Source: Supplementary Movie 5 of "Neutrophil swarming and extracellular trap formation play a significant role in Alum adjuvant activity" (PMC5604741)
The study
The authors inject Alum (aluminium hydroxide) with the protein antigen ovalbumin into the mouse ear pinna, image the injection site in living, anaesthetised animals by multiphoton microscopy, and examine the early tissue reaction and its relation to adjuvant activity.

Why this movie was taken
Fluorescent protein (Alexa-647) was adsorbed to the Alum so that the deposit itself could be located. The mouse is a LysM-eGFP reporter, in which myelomonocytic cells are green and neutrophils are the brightest. Grey is presumably the labelled Alum, and red presumably blood vessels filled with injected quantum dots; the paper gives no colour key for this movie. Blue is not explained (possibly collagen second-harmonic signal). Single tilted 3D-rendered view with a grid of unstated spacing; z-step 2.5 µm. The clock runs from 0 to 11 min 8 s over 16 frames, about 45 s apart if evenly spaced. Imaging was within about 2 h of injection; the exact delay is not given.

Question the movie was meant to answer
Where are the GFP+ cells relative to the labelled Alum, and how do their positions and movements change over time, if at all?

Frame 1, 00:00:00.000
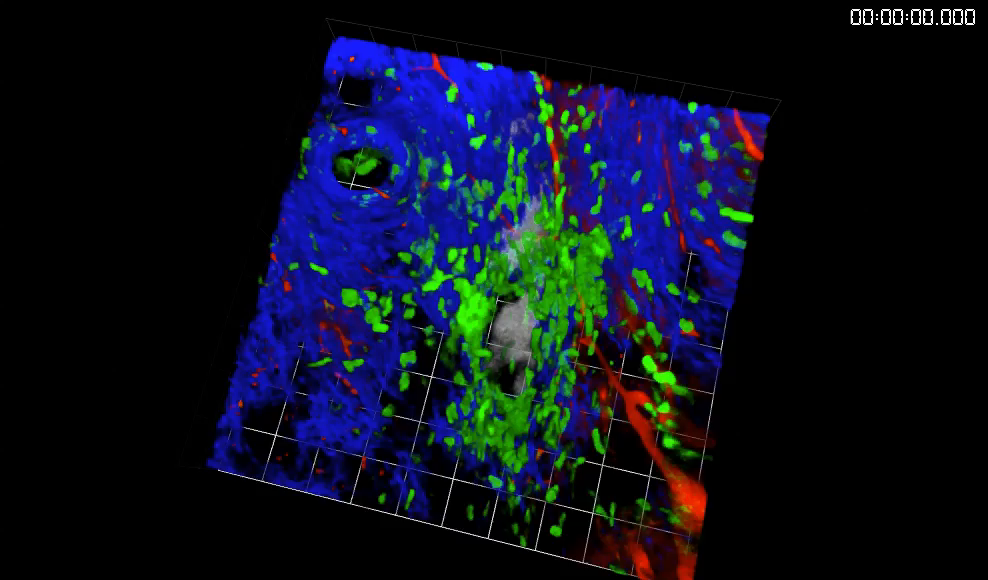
The skin of the ear pinna has already mounted a local myelomonocytic response: LysM-eGFP cells are packed into a dense, irregular collar around the labelled Alum, while cells farther out are sparse and scattered. The deposit lies in a gap in the probable collagen matrix, perhaps where the injected bolus pushed fibres apart. Its core is largely free of GFP+ cells, although cells overlap its fainter extension, and this tilted projection cannot separate contact from passing above or below.

Most collar cells are probably neutrophils, but monocytes and macrophages also carry the reporter. In other injured skin, neutrophils leave venules, crawl through the dermis toward damage signals and chemokines, and can amplify recruitment by releasing LTB4, forming swarms. Here a branching, presumably quantum-dot-filled vessel runs close to the collar, with bright cells alongside it, making it a plausible entry route; one frame cannot show whether they are leaving it. The round, matrix-walled opening away from the deposit is probably a hair follicle, and the signal inside may be autofluorescence.

The movie asks whether this collar is still gathering, circulating, invading the Alum or holding position. Alum and needle injury could both have drawn the cells, and this view cannot separate them.

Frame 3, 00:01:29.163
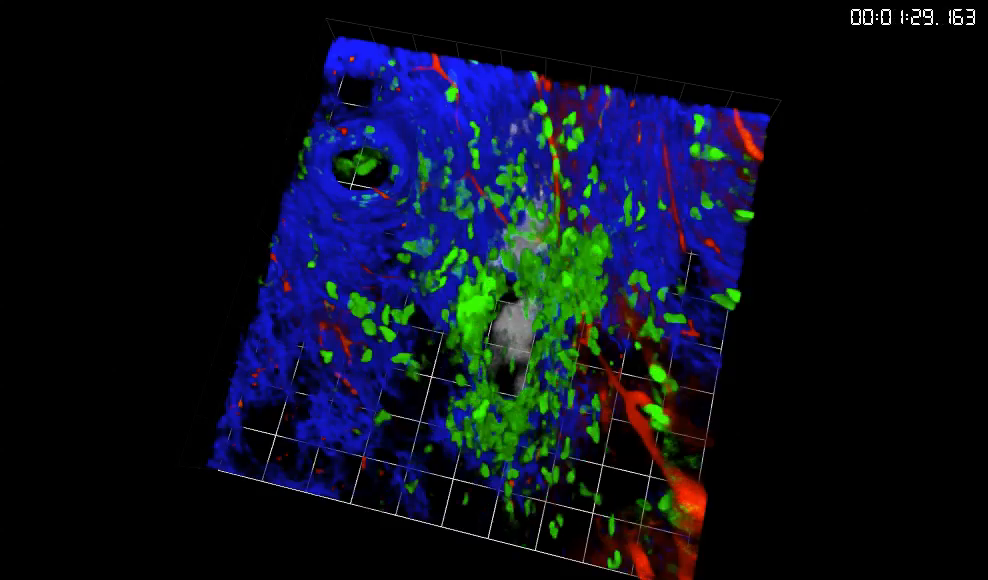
The GFP+ cells are actively crawling, and a vessel gives some of them a route toward the deposit. On the vessel passing the upper Alum, a row of slender cells slides toward the collar, one of them by about two cell lengths in 90 seconds, each interrupting the tracer where it lies. This fits crawling inside the lumen, although cells on the outer wall could look the same. Elsewhere many scattered cells change position and outline while the vessels, matrix and Alum core stay in register, so this is not simply tissue drift. In other diffusely inflamed skin, neutrophils move through the collagen scaffold without a shared direction (PMC9038224); here too individual cells go all ways, and any common inward drift is too small to establish in one interval.

The collar neither closes over the exposed core nor clearly thickens, but packed cells cannot be followed individually, so a steady outline could hide exchange. Chemoattractant or adhesive cues, or simple crowding, could hold cells there. Bright cells persist beside the large vessel, without a clear crossing of its wall. A thin vessel segment near the upper deposit, partly visible at the start, is exposed along more of its length as overlying GFP+ cells move off, so renewed flow is not needed to explain it.

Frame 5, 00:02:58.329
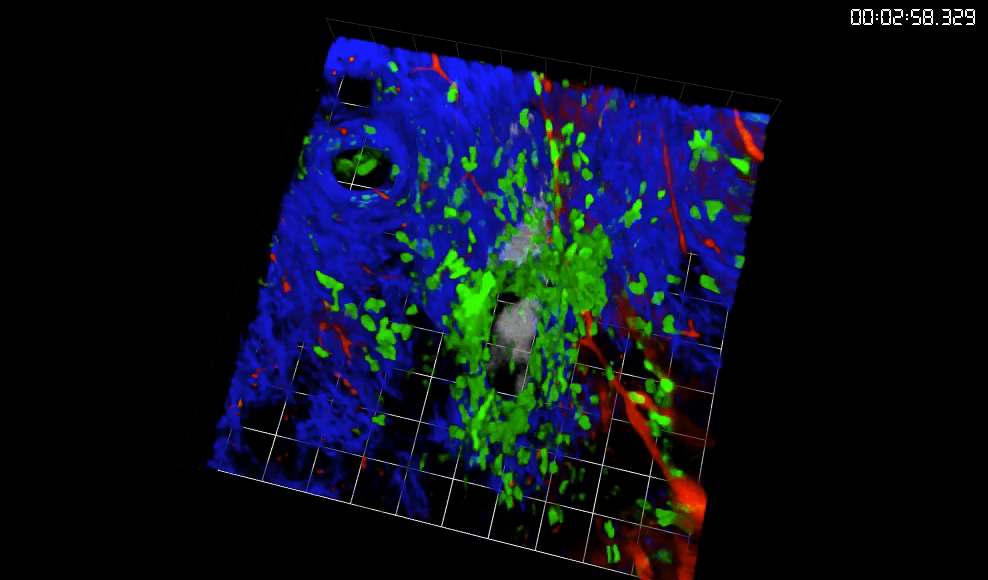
GFP+ cells now use the vessels in both directions, so vessel-guided movement is not simply recruitment toward the Alum. A cell that lay at the collar end of the narrow branch travels about two cell lengths down it, away from the collar and toward the large vessel, and the branch looks continuous behind it. On the vessel passing the upper deposit, the row of cells keeps advancing the opposite way, toward the collar. Both fit luminal crawling; cells following the outer wall remain possible.

Beside the large vessel, a bright cell or touching pair lengthens toward the vessel's bend, then resolves into two bodies, one overlapping the vessel and one just outside. This fits cells crawling along the vessel or parting after contact; in this projection it is not proof of transmigration in either direction.

Scattered cells stretch, round up and change neighbours, and the collar broadly keeps its outline. It is loosening over the fainter upper Alum extension, where cells cover clearly less of the deposit than 90 seconds ago, while the main core stays largely clear. Small GFP+ signals at the core's lower edge do not build up into an invasion. Cells again overlie much of the thin vessel segment near the upper deposit, enough to explain why less of it shows.

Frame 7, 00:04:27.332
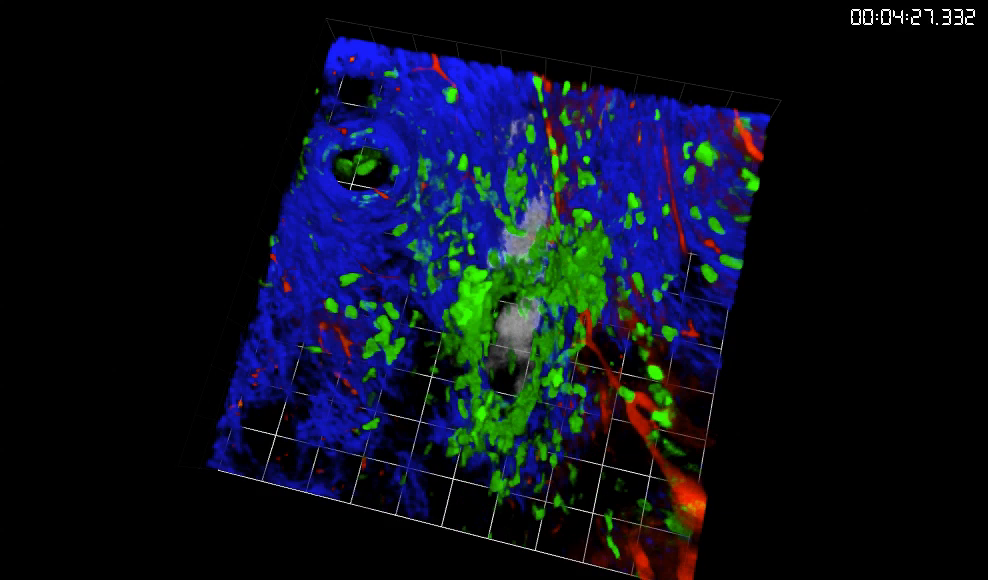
Two GFP+ cells travelling along the narrow branch from opposite ends have now met. The cell leaving the collar reaches the large vessel's bend by 3:42, just as the bright cell there shifts along the wall toward the collar; by 4:27 they form one continuous body across the base of the branch. That bright cell moves about a cell length or less and exposes a fork or loop it had partly hidden. On the vessel passing the upper deposit, cells continue in file toward the collar. Inside or outside the wall is unresolved for all of them.

Around the Alum the cells rearrange unevenly. Along the core's lower vessel-facing side, slender, separate cells give way to a more continuous curved band that covers no more area, so local packing explains it without an influx. Meanwhile cells keep clearing from the fainter upper extension, exposing more Alum, and a thin GFP+ overlap grows at the core's upper vessel-facing corner. Most of the core stays uncovered, and contact with it cannot be told from cells passing above or below.

Away from the Alum, a few cells touch, form a ring-like group, then spread into a branched clump, so clustering does not require contact with the deposit.

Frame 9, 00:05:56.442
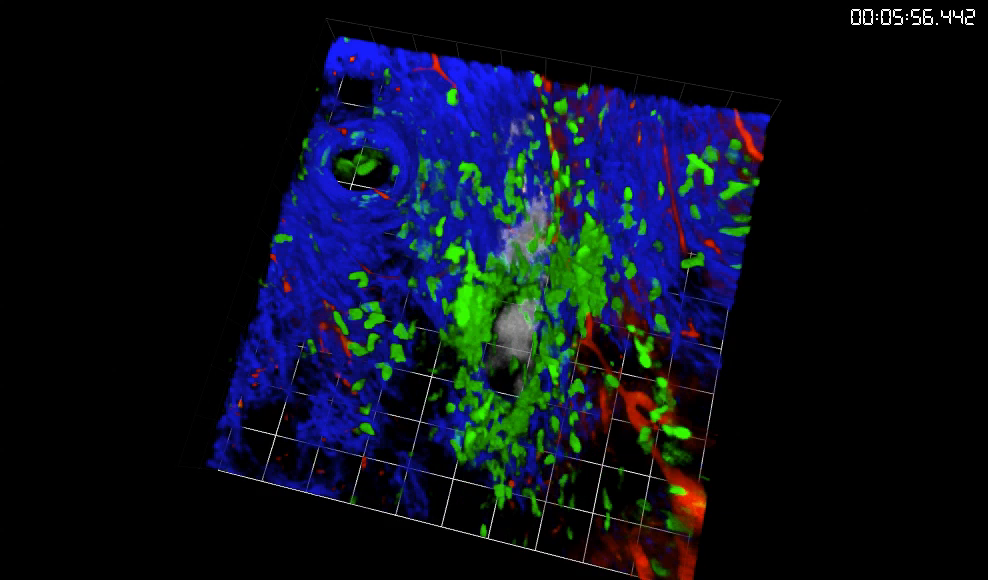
The GFP+ cells are breaking contacts as readily as they make them, so local packing here is reversible. The branched clump away from the Alum separates into individual bent and rounded cells that remain in the same neighbourhood. Along the core's lower vessel-facing side, the curved band narrows in its upper part while its lower part persists. In other tissues, neutrophil clusters can be limited as cells desensitise to their own attractants LTB4 and CXCL2 (PMC9038224); chance contacts between crawling cells could look the same.

The collar nevertheless persists. Cells shift around the upper Alum extension, much of which is now exposed, and the main core stays largely clear apart from the overlap at its upper corner. Retention or balanced exchange around the deposit would fit both observations.

After the meeting at the bend, one cell moves about a cell length up the branch toward the collar. It could be the newcomer from the large vessel or the earlier cell turning back, because the two had merged in view. Cells on the vessel passing the upper deposit also continue toward the collar. Others rearrange around the fork, and a bright elongated cell now lies outside it, so crawling is not uniformly directed toward the Alum, and crossing of the wall remains unproven.

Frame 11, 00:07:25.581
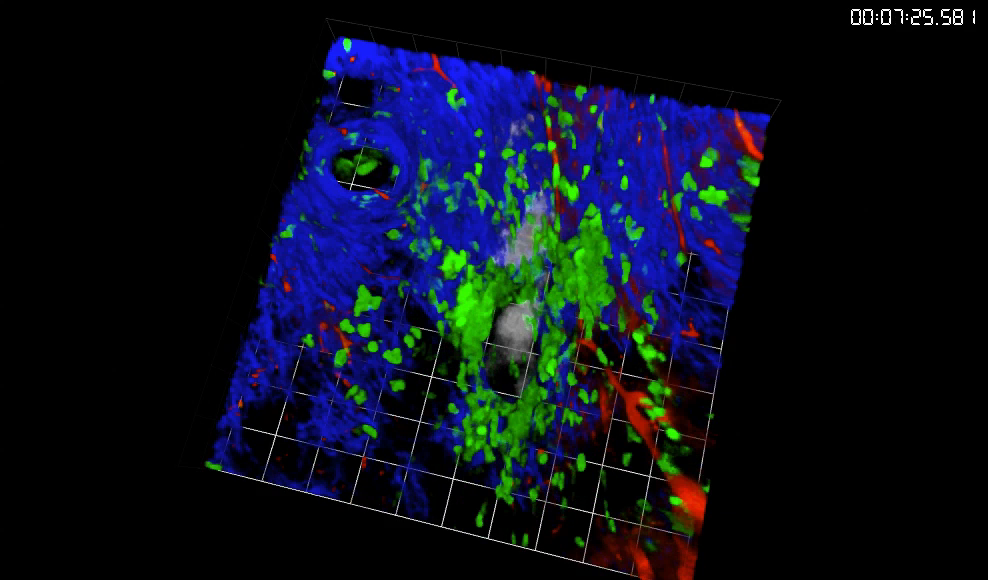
A GFP+ cell is still travelling steadily up the narrow branch toward the Alum collar, now faster: it advances about two cell lengths in 90 seconds, close to the pace of the cell that earlier came down the branch. The vessel signal is interrupted where it lies but continuous on either side. This fits a leukocyte crawling inside the vessel and displacing plasma tracer. In skin capillaries around infected beads, neutrophils crawled back and forth in just this way without leaving, using beta-2 and alpha-4 integrins rather than Mac-1 (PMC4192594), so crawling here need not lead to exit. A cell on the outer wall could mask the vessel in the same way, and no crossing is visible. Other cells change shape around the fork without following it, while the row on the vessel passing the upper deposit creeps on toward the collar.

Around the deposit, the curved band along the core's lower vessel-facing side has now thinned and broken up, so that consolidation was temporary. More cells lie along one flank of the fainter Alum extension, probably by local shuffling, yet the main core stays largely clear and the collar gains no obvious bulk. Away from it, bent cells round up and make new small clumps, one near a small vessel, so contacts keep forming and breaking.

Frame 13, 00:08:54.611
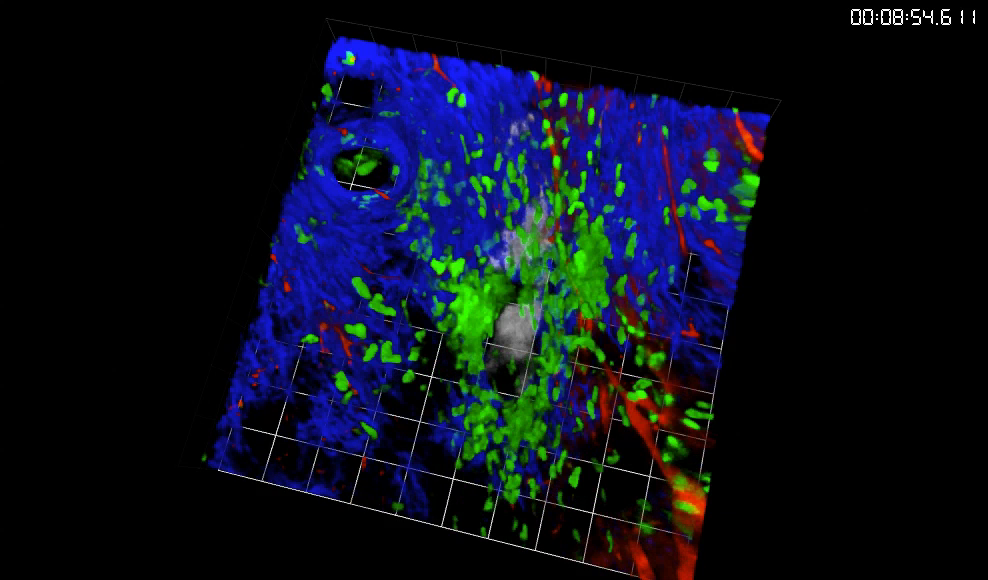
The cell climbing the branch completes its journey: by 8:10 it lies at the collar end and the tracer is continuous behind it. By 8:54 a long, curved GFP+ body, perhaps two cells end to end, reaches back down the same stretch. The traveller may have doubled back, or cells from the collar may have entered the branch. Clearing and re-masking fit cells crawling in the lumen or on the wall. On the vessel passing the upper deposit, cells keep moving toward the collar, about one cell length every 45 seconds.

Around the fork, cells gather, stretch and regroup, and others overlap the large vessel. Tracer beside the fork becomes easier to see as cells clear it, but a patch there was present from the start at similar brightness, so an uncovered vessel explains it better than new leakage. A small tracer spot also appears at the vessel-facing edge of the upper Alum extension; an exposed vessel tip or early leakage would both fit.

More slender cells now overlap the upper extension, lined up roughly with its long axis, perhaps following matrix fibres. The main core remains largely clear except at its margin, so close association with Alum is uneven. Away from it, clumps again loosen into elongated crawling cells.

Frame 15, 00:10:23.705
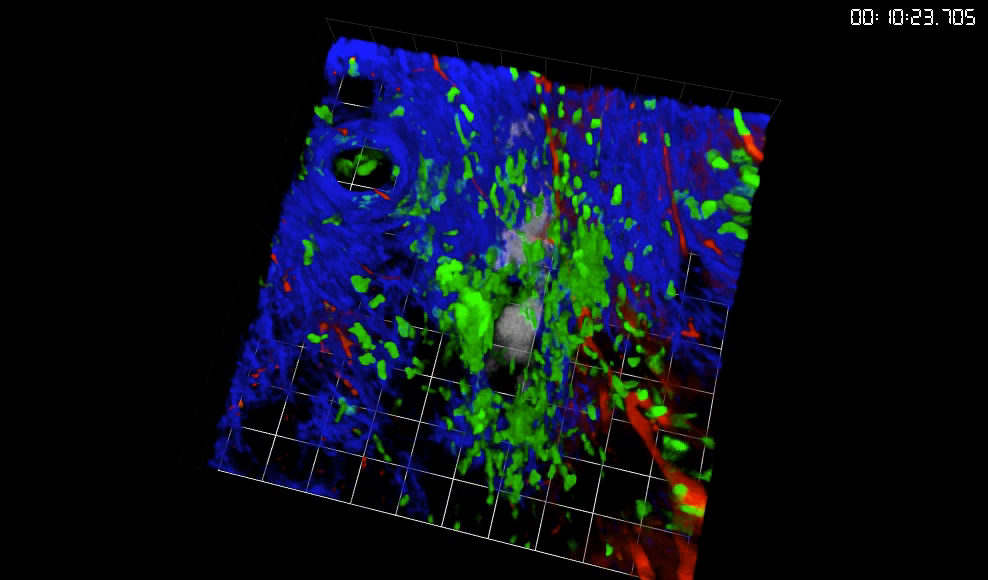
GFP+ cells move back down the branch, away from the collar. At 9:39 two cells lie in series along it, nearer the fork than before; by 10:23 the collar end is clear again and a cluster masks the branch at its junction with the fork. Cells shifting onto the branch from the large vessel's bend help build that cluster, so it forms where opposing traffic meets. In infected skin, neutrophils crawl back and forth in capillaries and impair their perfusion (PMC4192594); whether flow falls here is not measured. Far from the deposit, an elongated cell enters another vessel from the tissue edge and covers much of it, so vessel crawling is not confined to the Alum. On the vessel passing the upper deposit, cells still advance toward the collar, but the row thins and more tracer shows.

At the vessel-facing edge of the upper Alum extension, the tracer spot spreads into a wedge over the deposit. Local leakage is plausible; an uncovered or refilled vessel is not excluded. Tracer beside the fork does not spread further.

The collar flank opposite the large vessel draws into a smoother, compact mass without gaining brightness, with a gap beside its upper cluster. The core remains largely clear, although overlap at its upper corner covers somewhat more of it.

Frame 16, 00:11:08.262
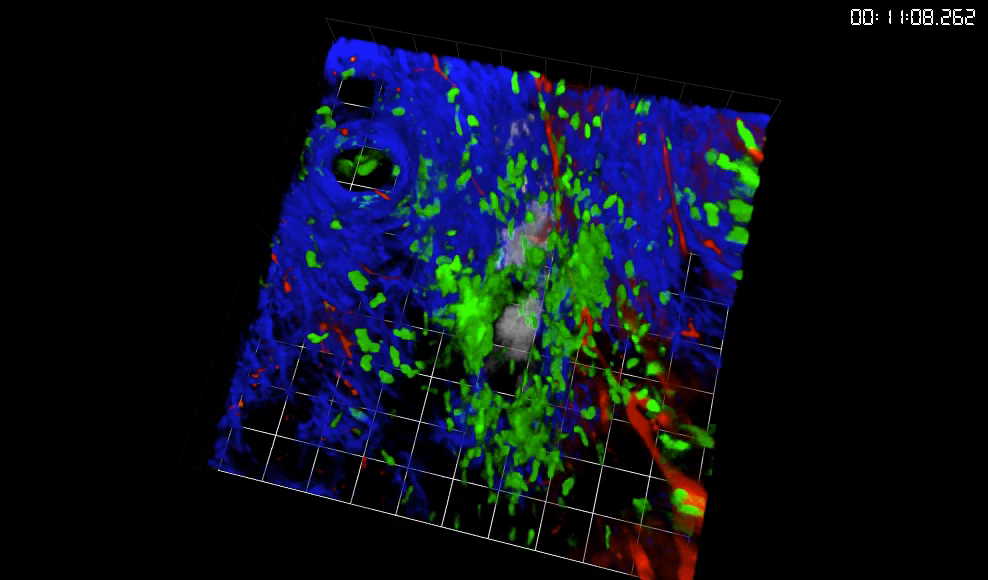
The GFP+ cells end the recording still mobile, with the collar in place and most of the Alum core uncovered. The flank that had looked compact regains an irregular outline, and the gap to its upper cluster largely fills, with little change in brightness or area; its smoothing was therefore brief, or partly overlap in depth. Cells over the upper Alum extension shorten, regroup and leave more of the deposit exposed, so their association with it is changeable.

The tracer patch over the vessel-facing edge of that extension spreads further. Leakage beside the Alum is now a real possibility, but cells uncovering a vessel, or a slight late shift in depth, could contribute.

Where the branch meets the collar, a hairpin-like vessel loop is less masked as a GFP+ cell shifts slightly down the branch toward the fork. The cluster at the fork junction stays put, perhaps adherent, and no wall crossing is visible. On the vessel passing the upper deposit, one of the last cells in the row advances about another cell length toward the collar.

Across these 11 minutes, scattered cells drift inward slightly and vessels carry cells both toward and away from the halo, yet it does not grow and its core is not invaded. Local cues probably retain the cells, while the dense deposit may exclude them. How the halo first formed, and whether cells later enter, lies outside this movie.

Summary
In this inflamed ear skin, the labelled Alum sits in a gap in the probable collagen, ringed by LysM-eGFP+ cells that are probably mostly neutrophils. The collar is already present at 0:00, so its formation was not recorded.

Scattered cells crawl throughout while vessels and matrix stay in register. They make and break contacts; a clump far from the deposit forms by 4:27 and separates by 5:56. Vessels carry the clearest directed movement. Along the vessel passing the upper deposit, cells move in file toward the collar for the whole movie, roughly a cell length every 45 seconds, and the row thins near the end. On the narrow branch traffic runs both ways: one cell leaves the collar and reaches the large vessel's bend by 3:42, a cell climbs back to the collar by 8:10, and cells move down again from 8:54. None is seen crossing the wall.

The collar persists but is remodelled. By about 8:10 it has opened between the core and its vessel-facing flank, and the flank opposite fills in slowly. Cells over the upper Alum extension thin out by 5:11, partly return by 8:54, then thin again.

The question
The movie answers this partly. GFP+ cells concentrate around the Alum and overlap a varying part of its fainter extension, from about half to a fifth, while most of the main core stays uncovered. Overlap with the core rises from under a tenth to about a fifth, mostly at its upper vessel-facing corner, which may be cells passing above or below.

Scattered cells move in all directions with a slight inward bias, under a tenth of a cell length per 45 seconds. The total GFP+ area hardly changes, and the collar does not grow. This fits slow arrival balanced by exit or by packing, not convergence or invasion. Paths inside the collar, true contact with Alum and wall crossing remain unresolved in this projection. Without a needle-only or vehicle control, the movie cannot assign the collar to Alum itself.

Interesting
1. Vessel traffic is one-way on one vessel and two-way on another. In infected skin, neutrophils crawl back and forth inside capillaries without emigrating, through beta-2 and alpha-4 integrins (PMC4192594); the same could occur here, or cells could follow the outer wall. I am confident in the movements and unsure of the compartment. Endothelial labelling with flow measurement and integrin blockade would test it.

2. Tracer appears at the vessel-facing edge of the upper Alum extension at about 8:54 and spreads to 11:08. Leakage beside the deposit is possible; an uncovered or refilled vessel, or a small late shift in depth, are alternatives. I am confident it appears and unsure why. Raw stacks, longer recording and a second tracer size would help.

3. The lower tail of the Alum core loses about half its signal, whereas the main core and the collagen signal each fall by only about a tenth. Cells could be dispersing labelled material, but protein desorption or a change in depth could do this, and much of the loss comes in the last frame. My confidence in a biological cause is low. Separately labelled Alum and protein, measured through the raw stack, would help.

4. GFP+ cells near the small vessel at the tissue's far edge more than double by 11:08, and one crawls into that vessel from 8:54. This could be recruitment beyond the deposit or cells wandering in from outside the volume; a wider field and needle-only controls would distinguish them.

